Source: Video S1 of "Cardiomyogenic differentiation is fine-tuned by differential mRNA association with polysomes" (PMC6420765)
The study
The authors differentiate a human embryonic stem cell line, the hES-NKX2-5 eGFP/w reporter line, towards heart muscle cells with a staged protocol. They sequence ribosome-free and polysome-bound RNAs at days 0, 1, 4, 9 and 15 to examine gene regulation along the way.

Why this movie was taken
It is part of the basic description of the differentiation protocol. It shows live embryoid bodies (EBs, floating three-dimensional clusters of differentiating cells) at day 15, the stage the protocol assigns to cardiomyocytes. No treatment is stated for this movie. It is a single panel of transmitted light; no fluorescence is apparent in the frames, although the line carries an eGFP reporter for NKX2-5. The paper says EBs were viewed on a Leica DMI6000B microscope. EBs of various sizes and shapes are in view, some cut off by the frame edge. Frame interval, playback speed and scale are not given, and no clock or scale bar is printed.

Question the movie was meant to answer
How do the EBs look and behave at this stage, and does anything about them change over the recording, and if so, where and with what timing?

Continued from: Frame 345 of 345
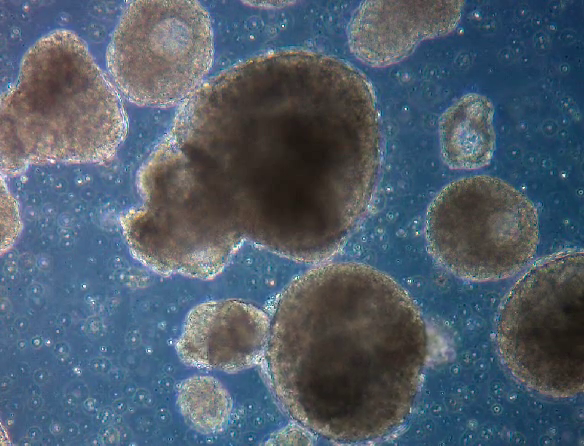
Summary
The embryoid bodies (EBs) behave as separate pieces of differentiating tissue, at least three of which contain muscle that beats without nerves, with a fourth probably joining late. In such cardiomyocytes, membrane currents and calcium cycling trigger each beat, gap junctions spread it, and calcium-activated actin and myosin shorten the tissue. This movie shows only the mechanical result.

The largest EB pulled inward at frames 27, 109, 192 and 281. Each time the middle of its free wall moved one to three frames earlier, the shoulder led and the upper wall followed, which fits excitation spreading from near the free wall. Most recovery took eight or nine frames, with a slow tail. Its lobes moved as if carried passively. The large round EB below it contracted with equal strength at about 52, 143, 236 and 330, pushing the small attached EB aside. The triangular EB was still for over 150 frames, then contracted near 158, 218, 266 and 308. The small attached EB changed shape by itself at about 304 and 344. Between beats the tissues returned to nearly the same resting shape, so no lasting growth or remodelling was evident.

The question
The movie answers the question clearly for three EBs and probably for a fourth. The EBs are compact and intact, varied in size and shape, and some have pale areas, probably cavities or thinner tissue. The changes are brief, repeated contractions: the largest EB at intervals of 82, 83 and 89 frames, the large round EB at 91, 93 and 94, and the triangular EB at roughly 60, 48 and 42. The small attached EB's two strokes lie about 40 frames apart. They do not beat together. The small pale EB facing the largest one moves only when that wall moves, probably carried by medium, and the others show no clear stroke. Beating supports functional cardiomyocytes, but the movie gives neither NKX2-5 status, cardiomyocyte fraction nor beats per minute.

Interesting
1. The two large EBs have similar intervals, but the round one's lag grows steadily, about 27, 37, 46 and 51 frames. This means separate pacemakers, probably with similar currents. Confidence is high for separate pacing. Longer timed recordings with calcium or voltage dye would test it.

2. The small attached EB and the round EB push and pull each other, yet neither triggers the other. Their contact probably transmits force without enough gap-junction coupling to pass excitation. Confidence is moderate, from two strokes of the small EB. Connexin-43 staining of the contact, and watching whether the pair later synchronises, would test it.

3. The triangular EB starts late and speeds up while the largest EB's last interval lengthens. A change shared by the whole dish, such as warming, does not easily explain opposite trends; local recovery of pacing cells or firing in bouts might. Confidence is high for the timing, low for the cause. Longer temperature-controlled recording with ivabradine (funny current) or ryanodine, which slowed calcium transients in related human cardiomyocytes (PMC3069979), could separate causes.

4. The largest EB's main body moves in the same order each beat while its lobes seem carried, and several EBs stay still. Cardiomyocyte amount or coupling may differ. Confidence is high for the motion, low for the cause. NKX2-5 eGFP imaging, troponin staining and electrical pacing of still EBs would test it.

